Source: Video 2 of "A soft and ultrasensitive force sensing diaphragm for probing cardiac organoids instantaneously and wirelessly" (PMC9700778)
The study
The authors grow millimetre-sized cardiac organoids from human induced pluripotent stem cells (line iPS-Foreskin-2), combining cardiomyocytes and endothelial cells into a spheroid that is then embedded in Matrigel. They build a soft culture well with a thin force-sensing membrane to measure the organoids' contractions, and compare it with optical video and other methods.

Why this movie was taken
It is part of checking how the organoids move before sensor readings are combined with imaging. Single organoids suspended in medium were filmed from top, bottom and side; which view or views this file holds is not stated. It is ordinary optical video with no fluorescent marker, so colours and brightness report only the look of the tissue. No drug or electrical stimulation is mentioned for it. The first and last frames show one organoid in a single panel. Scale bar 200 µm. No clock is printed and the frame interval is not given.

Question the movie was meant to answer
Does the organoid move, and if so, how do the timing and extent of movement compare between its different parts?

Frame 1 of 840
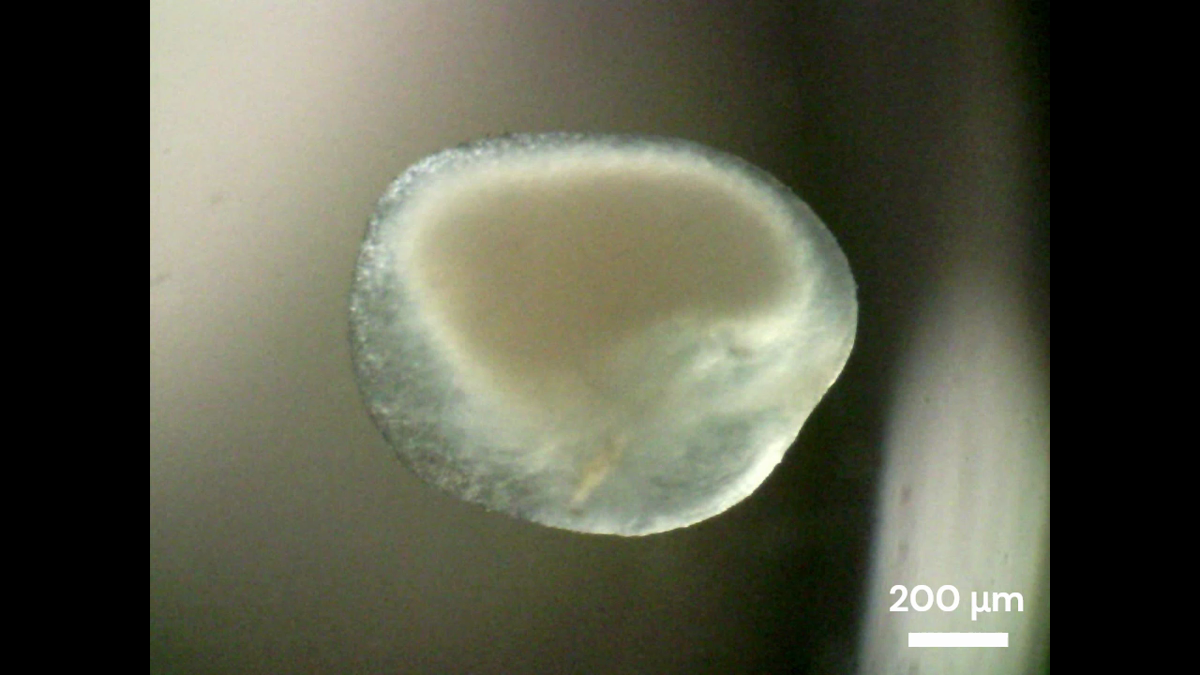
The system is a single human cardiac organoid, about 1 mm long and 0.8 mm across, built from iPSC-derived cardiomyocytes and endothelial cells and embedded in Matrigel. In such tissue, cardiomyocytes typically fire spontaneously: each action potential lets calcium in and triggers more from internal stores, myosin pulls on actin, and gap junctions pass the excitation from cell to cell. Well-coupled regions then shorten nearly together, while passive tissue and matrix are dragged along. With no stimulation mentioned, any beat would have to start within the organoid, and the movie asks which parts move, how far and in what order.

The organoid is intact but not uniform. A dense, off-centre mass is probably compact, cell-rich tissue, though thickness also darkens it. A paler layer surrounds it, granular along one flank and broadening into a streaky lobe on the side away from the mass; this could be looser cells, matrix or both, and without markers cardiomyocytes and endothelial cells cannot be told apart. A narrow strand in that lobe and a slight notch in the nearby margin give landmarks for following local strain. One frame cannot show whether the muscle is relaxed or contracting, so this serves as a reference shape, not a proven resting state.

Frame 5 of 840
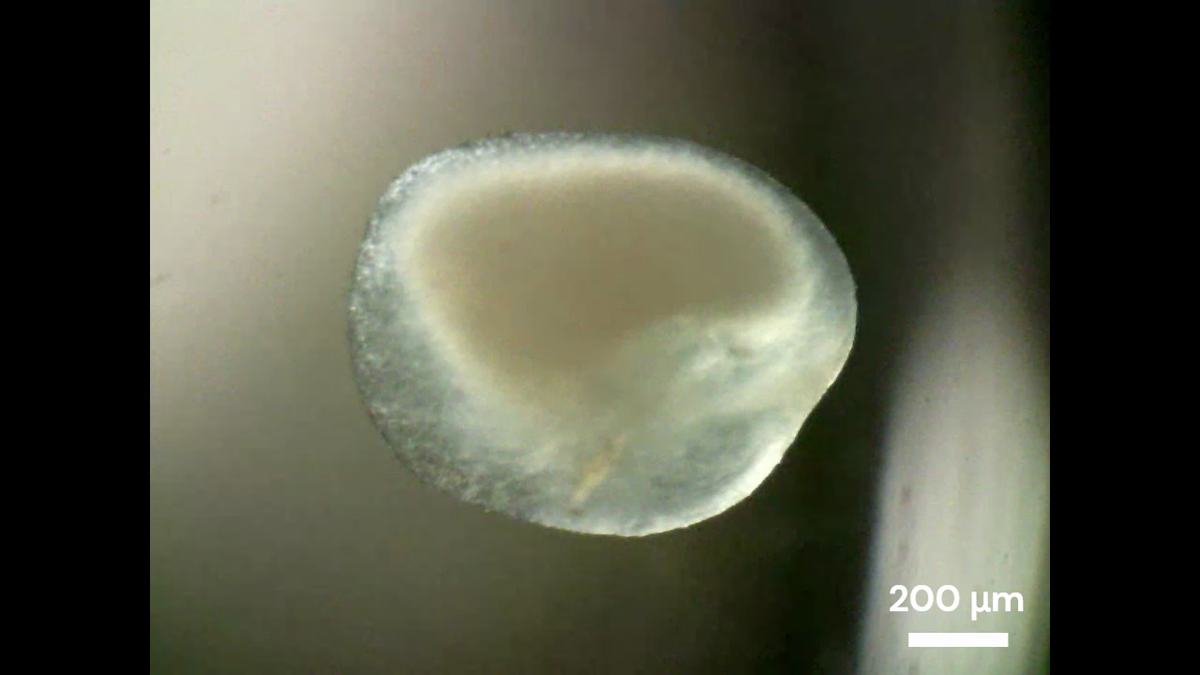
The organoid is probably shortening very slightly across its dense end. The rim around the dense mass on the notch side, here called the shoulder, moves about 3 µm toward the mass, while the hollow beside the notch shifts about 2 µm the other way, outward. The strand and the dark crease between mass and notch move by a micrometre or less, and the smoother look of the tissue comes from video compression.

Opposite movement of two neighbouring stretches of margin argues against simple drift. It would fit cardiomyocytes around the mass pulling the shoulder in while soft, nearly incompressible tissue is pushed toward the lobe. Myosin would then still be adding force, or holding it near its maximum. The shifts are small enough for image variation to account for some of them, so a contraction is only a guess here, and this shape cannot be taken as the relaxed one.

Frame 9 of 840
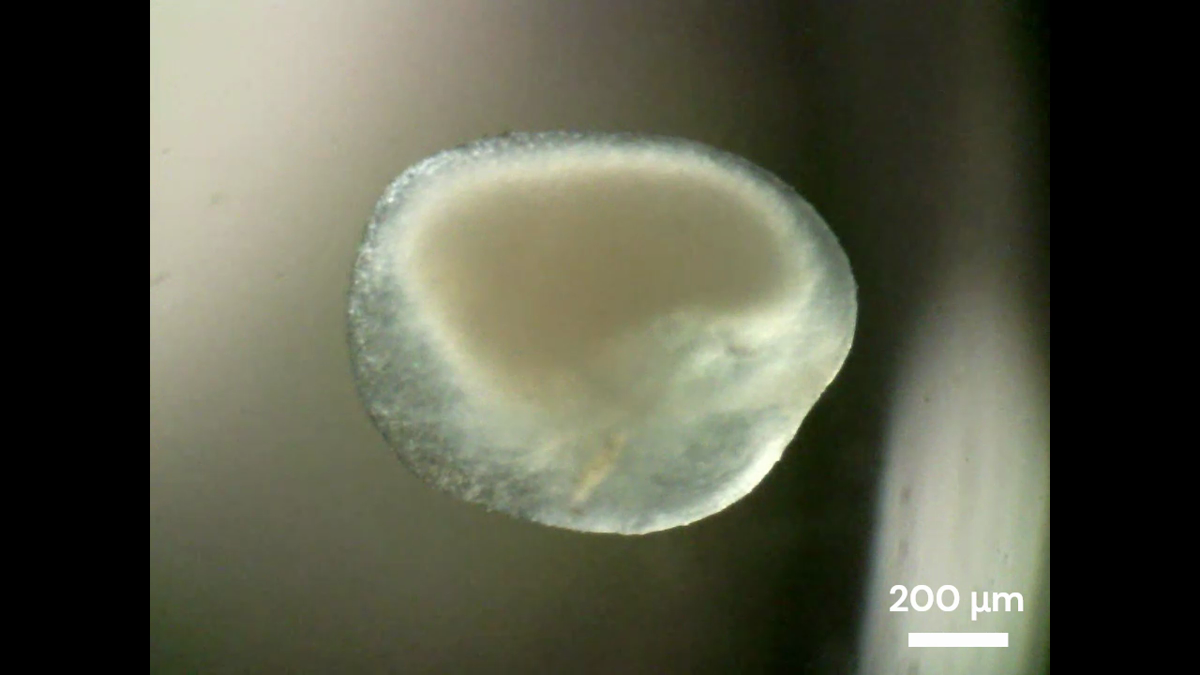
The organoid changes shape as a whole, probably because it is relaxing. The dense end lengthens by about 15 µm between the granular flank and the shoulder on the notch side: the shoulder springs outward by about 10 µm and the upper granular flank slides back by almost as much. The notch margin moves the opposite way, toward the dense mass, by about 4–10 µm, deepest in the hollow beside it. The crease shifts about 6 µm, and the lobe's lower rim and the strand about 3–4 µm. Most of the notch's movement is over within the first few frames.

Regions that move in opposite directions at once cannot be drifting together. Lengthening of the cell-rich end would fit cardiomyocytes letting go as calcium is pumped back into stores and out of the cell and myosin detaches. Tissue that had been squeezed into the lobe would then recoil, so the margin can draw in without any muscle shortening there. A contraction of the lobe itself remains possible until a full cycle is seen.

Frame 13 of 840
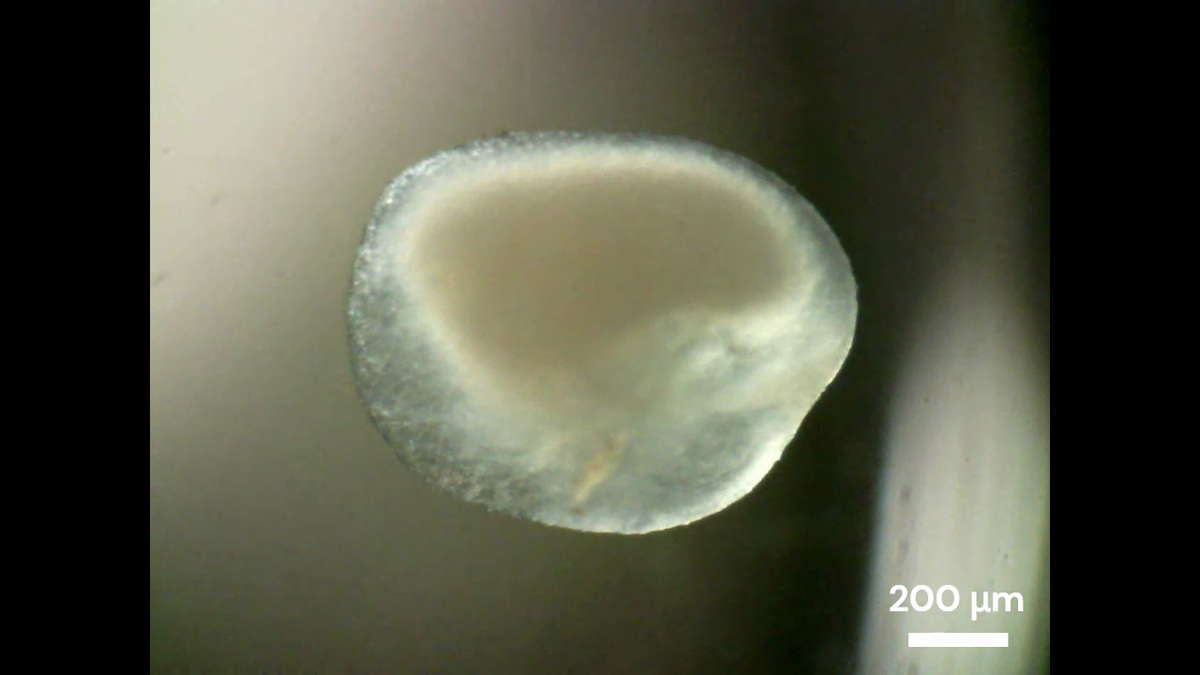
The organoid is finishing the same movement and slowing, as expected of tissue settling toward rest. The shoulder moves out another 2 µm or so, the upper granular flank slides on by about 3 µm and the crease by about 2 µm, so the dense end lengthens by a further 4–5 µm. The notch margin has almost stopped, with a shift of about 1 µm, and its hollow keeps its depth. The lobe side therefore reaches its settled position before the granular flank does.

A fast start followed by a slow tail fits relaxation: as calcium falls, myosin heads detach over time, and viscous tissue and matrix slow the elastic recoil. The granular flank may lag because its muscle releases later, or because it is softer or more heavily damped; motion alone cannot tell these apart. A contraction held near its peak could also slow down in this way, so the phase is still an inference.

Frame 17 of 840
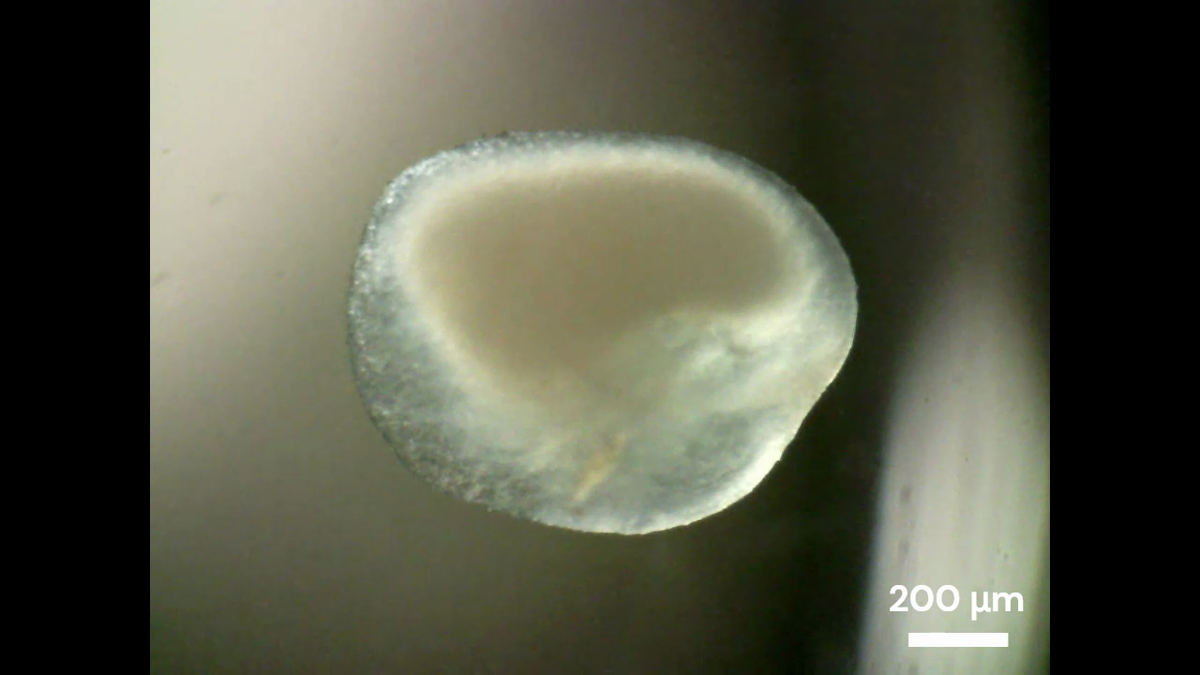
The organoid is now nearly still, and this is probably the resting part of its cycle. The hollow, strand, granular flank, crease and shoulder all shift by only about 1 µm, and the dense end stays at its greatest length. The crease looks slightly crisper, which more likely reflects image quality than strain.

After a movement that lengthened the cell-rich end and then tailed off, stillness fits relaxed muscle better than held tension: calcium would be low, few myosin heads bound, and the drawn-in notch simply the unloaded shape of the lobe. Quiet mechanics need not mean quiet cells. In spontaneously active human iPSC-derived cardiomyocytes, calcium leaving the stores and membrane currents together bring the cell back to threshold between beats (PMC5808345), and neither is visible here. A sustained contraction or a passive shift to a new position would look equally still, so the next stroke has to decide.

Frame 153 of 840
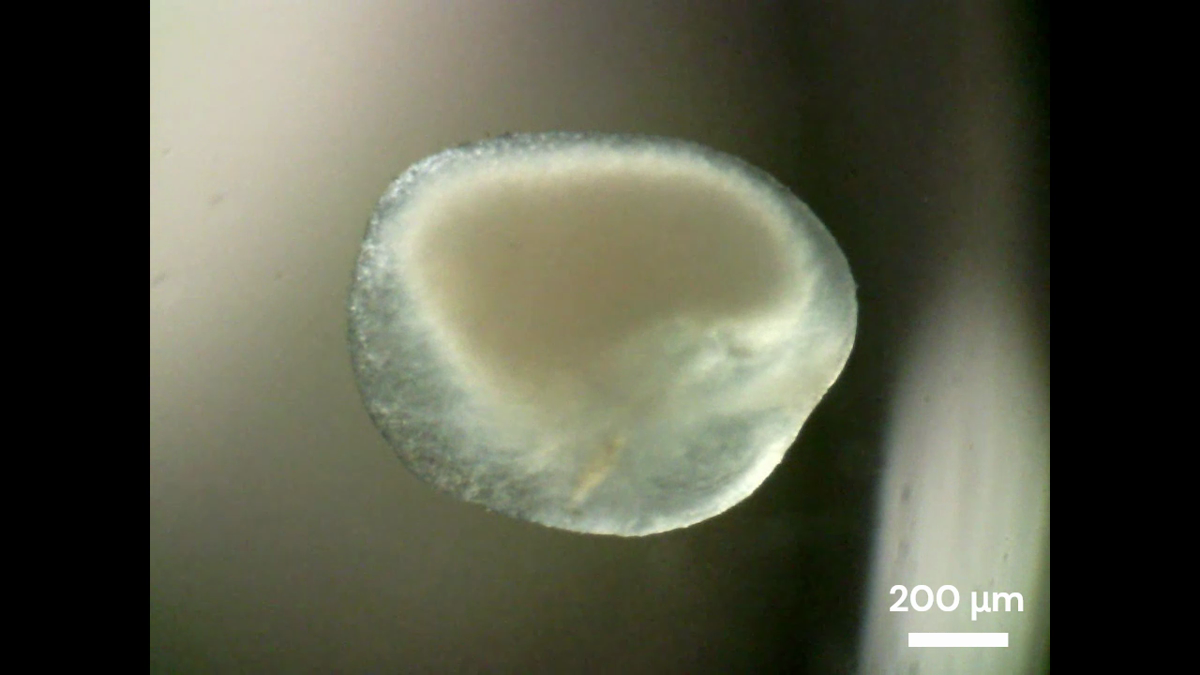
The organoid is beating as a whole, and has just contracted again after about nine beats since frame 17. In this stroke the shoulder on the notch side is pulled about 13 µm toward the dense mass and the granular flank slides by a similar amount. The cell-rich end shortens by about 20 µm, a little over 2%. At the same moment the notch margin bulges outward and its hollow moves out by about 10 µm, so it fills rather than deepens. The crease, strand and lower rim shift by about 5–9 µm.

The displaced shape is reached within about three frames, held briefly and lost more slowly, which identifies it as the probable contraction; the drawn-in notch is the resting shape. Cardiomyocytes around the mass probably squeeze soft tissue into the lobe. With no stimulation described, pacemaking cells within the tissue probably trigger each beat. Slow calcium handling, typical of these cells (PMC5808345), would fit the slower return, as would viscous drag.

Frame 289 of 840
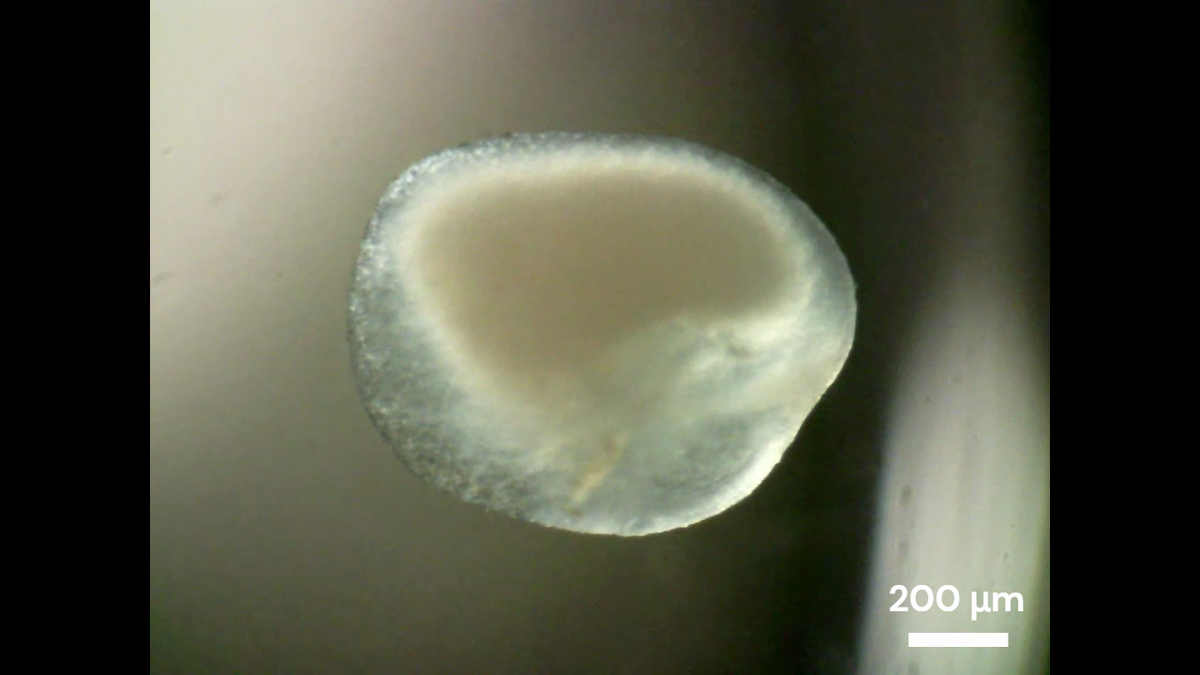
The organoid keeps beating with the same whole-organ pattern, about eight beats later, and is again contracted. The shoulder and granular flank are pulled together across the dense mass while the notch margin and its hollow bulge outward. The hollow has already begun to ease back toward the mass while the shoulder is still fully drawn in. The lobe side therefore starts its return ahead of the cell-rich end. Resting shapes before and after match closely, so no lasting deformation is visible.

The earlier recoil of the lobe could mean that its muscle relaxes first. It could also mean that the lobe is passive and springs back as soon as the squeeze weakens, while the shoulder, nearer the muscle, stays pulled in. Repetition of the same pattern suggests that the same pacemaking and contractile cells are recruited each time, probably through gap junctions. Without calcium or voltage signals, neither the pacemaker site nor the strongest muscle can be placed.

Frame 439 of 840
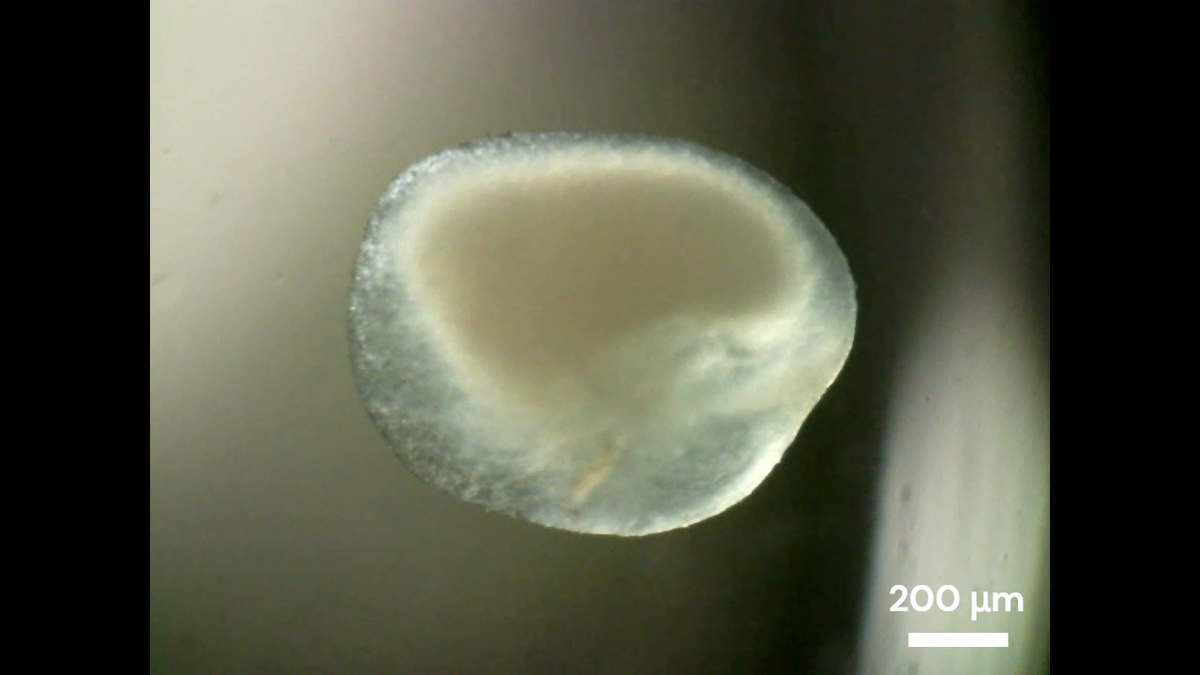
The organoid is still beating with undiminished movement after about nine more beats, and is again caught in contraction. The shoulder and granular flank are drawn in across the dense mass, and the notch margin has bulged outward and is beginning to return. The hollow is easing back while the shoulder holds its contracted position, the same order as before. The resting shape is unchanged, so neither stretch nor weakening has accumulated.

The cardiomyocytes are therefore probably still cycling calcium and supplying enough ATP for both myosin contraction and calcium reuptake. The parts leave rest nearly together, mostly within about half a frame, which would fit cells excited almost at once through gap junctions. In other human iPSC-derived cardiac tissue containing endothelial cells, connexin 43 sits at cardiomyocyte borders (PMC5496874). Mechanical tethering could also make passive tissue move in step, so simultaneous motion does not prove simultaneous excitation, and steady displacement does not prove steady force.

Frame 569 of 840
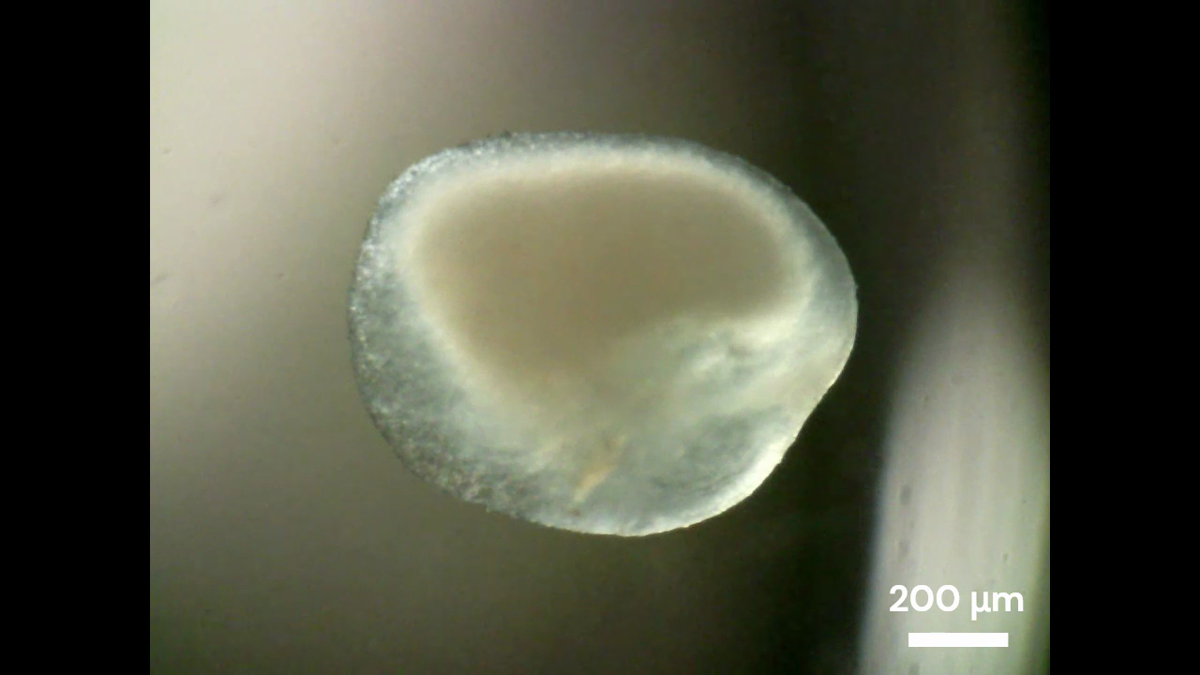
The organoid is still beating, about eight cycles later, and has just swung from rest into contraction. Over two or three frames the shoulder is pulled in by about 12 µm and the notch's hollow is pushed outward by about 9 µm; only the start of the hold is seen. The resting shape beforehand matches earlier rests, so neither lasting shortening nor matrix deformation is accumulating.

The abrupt start fits muscle that is switched on together by a shared action potential. In the preceding cycle the return took longer than this stroke, consistent with calcium being cleared, myosin detaching and tissue recoiling against viscous drag. Movement is spread around the whole organoid, largest at the shoulder and granular flank and smaller at the lobe's lower rim. That pattern points to shortening across the dense end, with the lobe yielding to it, although differences in stiffness could shape the same map.

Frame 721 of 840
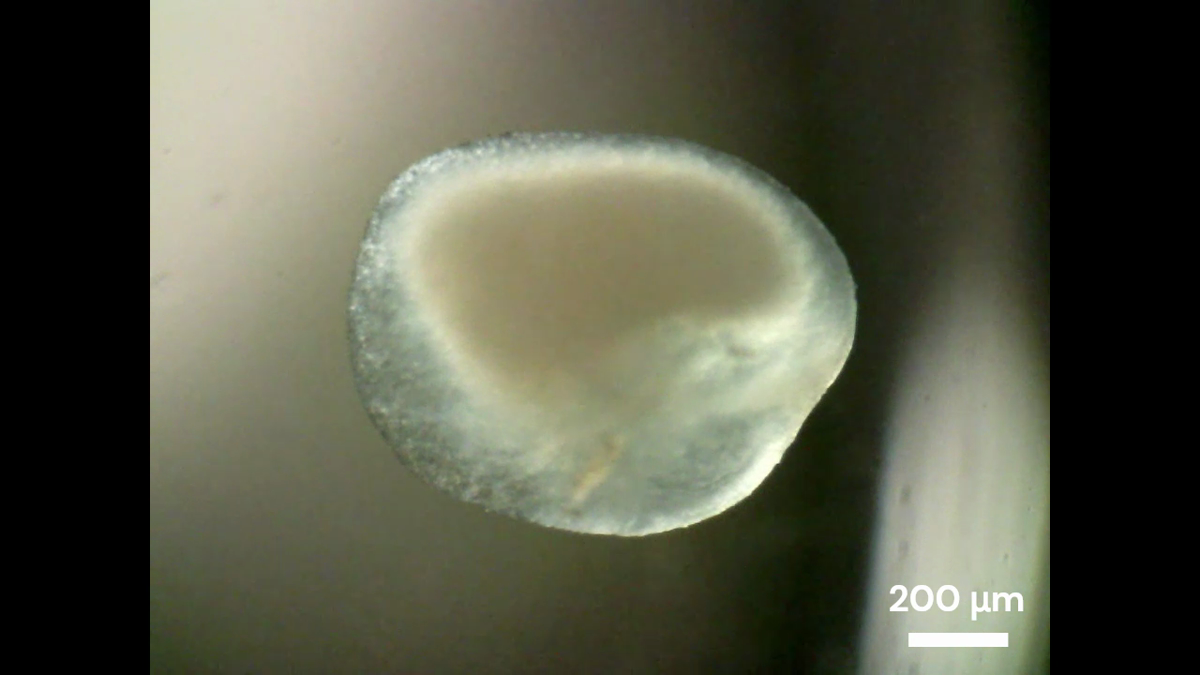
The organoid is still beating in the same way after about nine more cycles and is holding its contraction. It contracted within about four frames: the shoulder came in by about 12 µm, the notch's hollow went out by about 10 µm, and both now stay near their extremes. The outward notch is thus the active, short-lived shape, and the resting shape before the stroke is unchanged.

A shortening of about 2% across the cell-rich end is small, but it need not mean weak muscle. Cardiomyocytes working against stiff neighbouring tissue and Matrigel can develop tension with little shortening, and shortening along the line of sight would be hidden. The brief hold is where active tension roughly balances the elastic resistance of tissue and matrix. The movie therefore shows how the organoid yields during each beat, whereas force has to be measured separately.

